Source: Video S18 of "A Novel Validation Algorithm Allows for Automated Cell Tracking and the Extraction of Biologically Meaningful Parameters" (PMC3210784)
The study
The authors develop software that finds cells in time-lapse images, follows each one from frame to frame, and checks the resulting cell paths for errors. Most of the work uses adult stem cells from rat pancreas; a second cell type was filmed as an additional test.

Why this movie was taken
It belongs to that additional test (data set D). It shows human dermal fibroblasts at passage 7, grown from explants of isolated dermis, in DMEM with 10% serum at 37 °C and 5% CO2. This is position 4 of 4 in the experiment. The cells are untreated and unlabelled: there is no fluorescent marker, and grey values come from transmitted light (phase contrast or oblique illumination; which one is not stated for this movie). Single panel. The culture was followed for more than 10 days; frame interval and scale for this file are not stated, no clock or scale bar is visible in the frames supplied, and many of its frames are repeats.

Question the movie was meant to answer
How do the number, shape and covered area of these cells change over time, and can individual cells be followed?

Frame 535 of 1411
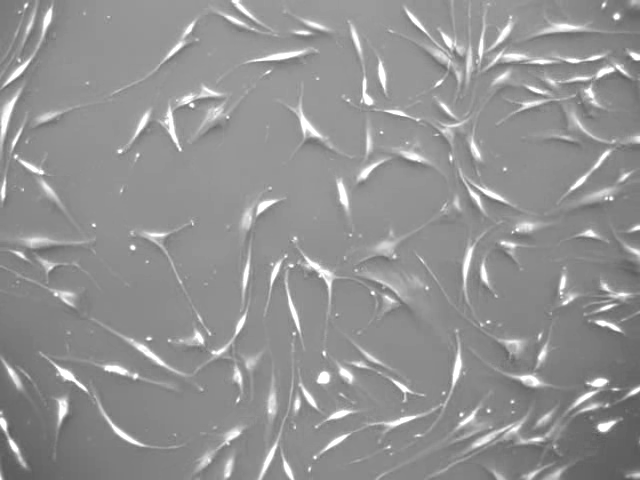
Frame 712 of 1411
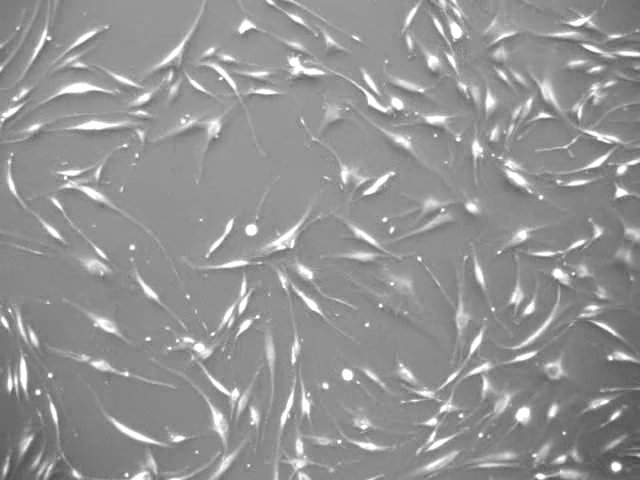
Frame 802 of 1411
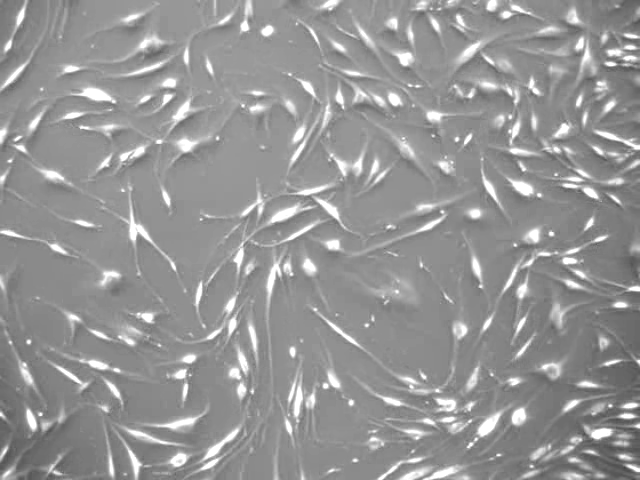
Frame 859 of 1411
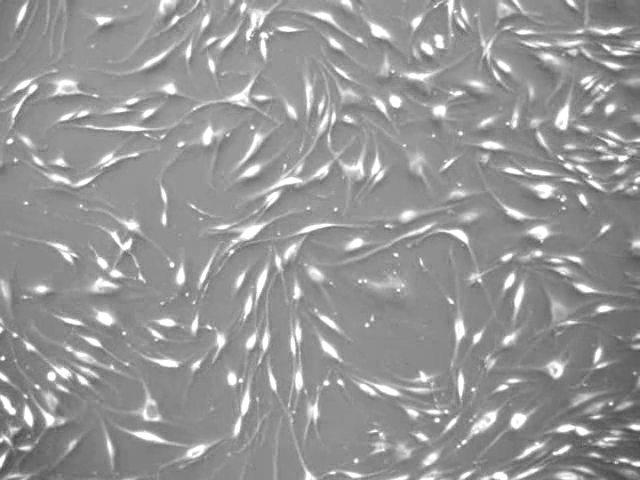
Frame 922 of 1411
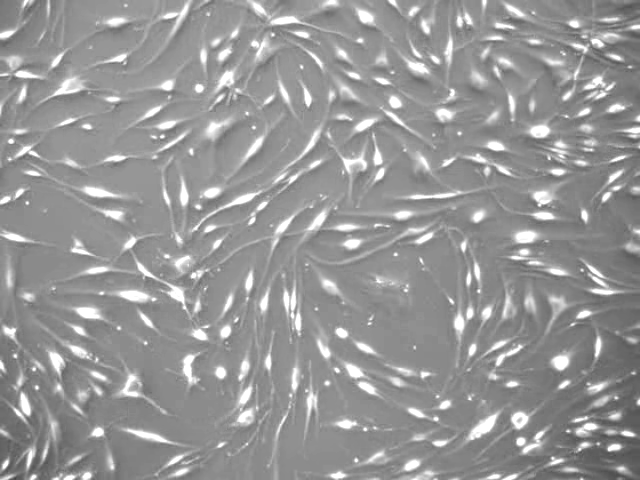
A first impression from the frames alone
A shed tail persists as a beaded relic and may later guide another cell. The tail tip hardly moves after its owner turns away. By about 766 the tail is a short strand with bright beads, apparently free of any cell body, and it remains nearly unchanged to about 927. At 961-967 a rim cell has moved up to its lower end, and by 1008-1048 that cell has a broad process pointing along the same line, ending near the old tip. This suggests an abandoned adhesive remnant outlasting its owner by well over a hundred frames and serving as a track for a different cell. Retraction fibres and bead-like vesicles left by crawling cells are known; reuse by a neighbour here is inference.

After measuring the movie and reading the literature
Fibroblast turns along and gathers neighbour's severed tail
In one filmed event, a human skin fibroblast left a long piece of tail on the dish for about two hundred frames, until another fibroblast reached it, pushed out an arm along the same line and gathered it up; whether the remnant steered that cell was not tested.

What is not shown comes first. Whether the remnant steered the later cell needs a comparison with chance; mine was contaminated by the relics' own beads and is discarded. The measured claim rests on one event.

Human dermal fibroblasts here crawl with long trailing arms. One spindle leaves the pocket beside a broad flat cell, but its tail tip stays near (418,257) from frame 523. Into the 680s the tail still reaches its owner, crossing a second, upright cell. Between about 664 and 697 that cell's body lies on the crossing, the far part fades, and the near part is left behind. That the crossing cell cut it is inference.

The remnant is separate at this resolution. Its lower end condenses into a bead by 817. Beyond it, grey values fall to background in all profiles from 742 to 928, and the lower bead varies by only 1 px. It was not entirely unchanged: its middle faded and its upper bead wandered by about 5 px. If 'more than 10 days' fills 1411 frames, the free relic lasted over a day; this clock is inferred.

The upright cell reaches the lower bead at 940-961. A broad process then lies along the relic, and the upper bead moves toward the cell, fastest after contact: 43 px per 100 frames. By 1006-1030 the beads lie over the cell and the strand is gone. The first reader missed this gathering. Slow inward creep had begun before visible contact, so self-contraction may contribute. The process is within about 7 deg of the old axis at 970-1054, and the body moves about 40 px that way, but both swing back by 1090-1102.

I followed five relics through a cell contact, hand-picked, so the count is not a rate. A cell lined up with three: the target and two in S15. In S16 it was none of two: one bead row was crossed and remained, and one relic's large bead was taken by a cell lying across it. Detached tails thus recur in S15 and S16; following them is not a rule, and the pocket margin remains a rival cue.

The source paper discards small objects and sets migration analysis aside in the passages read; Figure S2 could not be opened. The nearest opened work shows fibroblast tracks followed and engulfed by cancer cells (PMC10431708). What is left as new is small: a large severed tail and a receiver from the same culture. Membrane and adhesion labels, and laser-cut tails with and without removal, would decide whether it guides.

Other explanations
1. The strand is a living process of the upright cell throughout (about 0.1). FOR: that cell touches it at 664-715, and a thread thinner than a pixel (about 3.4 um, inferred) or hidden in the dark halo would be missed. AGAINST: the strand predates the contact and belonged to another cell, and the gap is at background in all profiles from 742 to 928.
2. The turn follows the flat cell's margin, open space or local alignment, and the relic is collected in passing (about 0.5 as the cause of direction). FOR: the pocket margin is close, fibroblasts align with neighbours, the cell swings back, and 2 of 5 relics were not followed. AGAINST: the process comes within about 7 deg of the relic after contact. Not excluded.
3. The relic contracts by itself and the cell is passive (about 0.2). FOR: free relics condense without a cell (lower end here; S16), and slow inward creep precedes visible contact. AGAINST: speed rises around contact and the beads end over the cell.
4. Drift, focus, repeated frames or compression (<0.03). Jitter is at most 1 px; compression blocks affect the faint background only.
5. Ordinary migrasomes on retraction fibres (about 0.15 as the whole account). The beads span several pixels, roughly 10 um by inferred scale, against 0.5-3 um for migrasomes; but saturation and halo inflate size, so this is weak evidence.

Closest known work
Nearest, opened: PMC10431708 (passages). Migrating cancer-associated fibroblasts leave thin membranous tracks stable for days; cancer cells adhere to them, migrate along them and engulf them ('read and erased'). SAME: a fibroblast's remnant persists, a later cell lines up with it, and it disappears. LEFT AS NEW: one severed tail of about 50 px that condenses into large beads, and a receiver from the same fibroblast culture; one event, without labels or molecular tests.
PMC7617726 (opened, passages): review; retraction fibres degrade, migrasomes of 0.5-3 um remain up to several hours and can be taken up; broken fibres pearl into 50-250 nm beads. Similar sequence, different size, and no neighbour lining up in the passages read.
PMC9926842 (opened, passages): marrow stromal cells leave retraction-fibre and migrasome networks that attract blood-lineage cells; leukaemic cells absorb migrasomes while moving. Similar attraction and uptake, different receiving cells and scale.
PMC8257581 (abstract opening only) and PMC9091308 (abstract opening only): migration guided by spatial memory, and vesicle-rich trails; neither was opened.

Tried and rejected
Automated chance test over four HDF movies: 125 candidate strands; first bright body at the strand's place within 20 deg of it in 0.74 of cases, against 0.35 for bodies 30-60 px away. REJECTED as evidence despite its favourable result. For the known strand and the S16 (357,286) strand the 'body' scored (frames 757, 301) was the relic's own bead, and many candidates are living processes whose owner returns. Alignment above chance therefore remains untested. An earlier version stopped partway. A repeat limited to separately tracked neighbour cells was not run: the call allowance was used up.
Centroid tracking of the upper bead failed until about 745 (its start point was off the bead) and gave no usable summary; the axis measurement in checks replaced it.
The first strand detector was unselective and stopped on memory; the isolation-filtered one finds the known strand.
The angle measurement is unreliable before about 970, so the size of the turn from before to after contact is read by eye from a check.

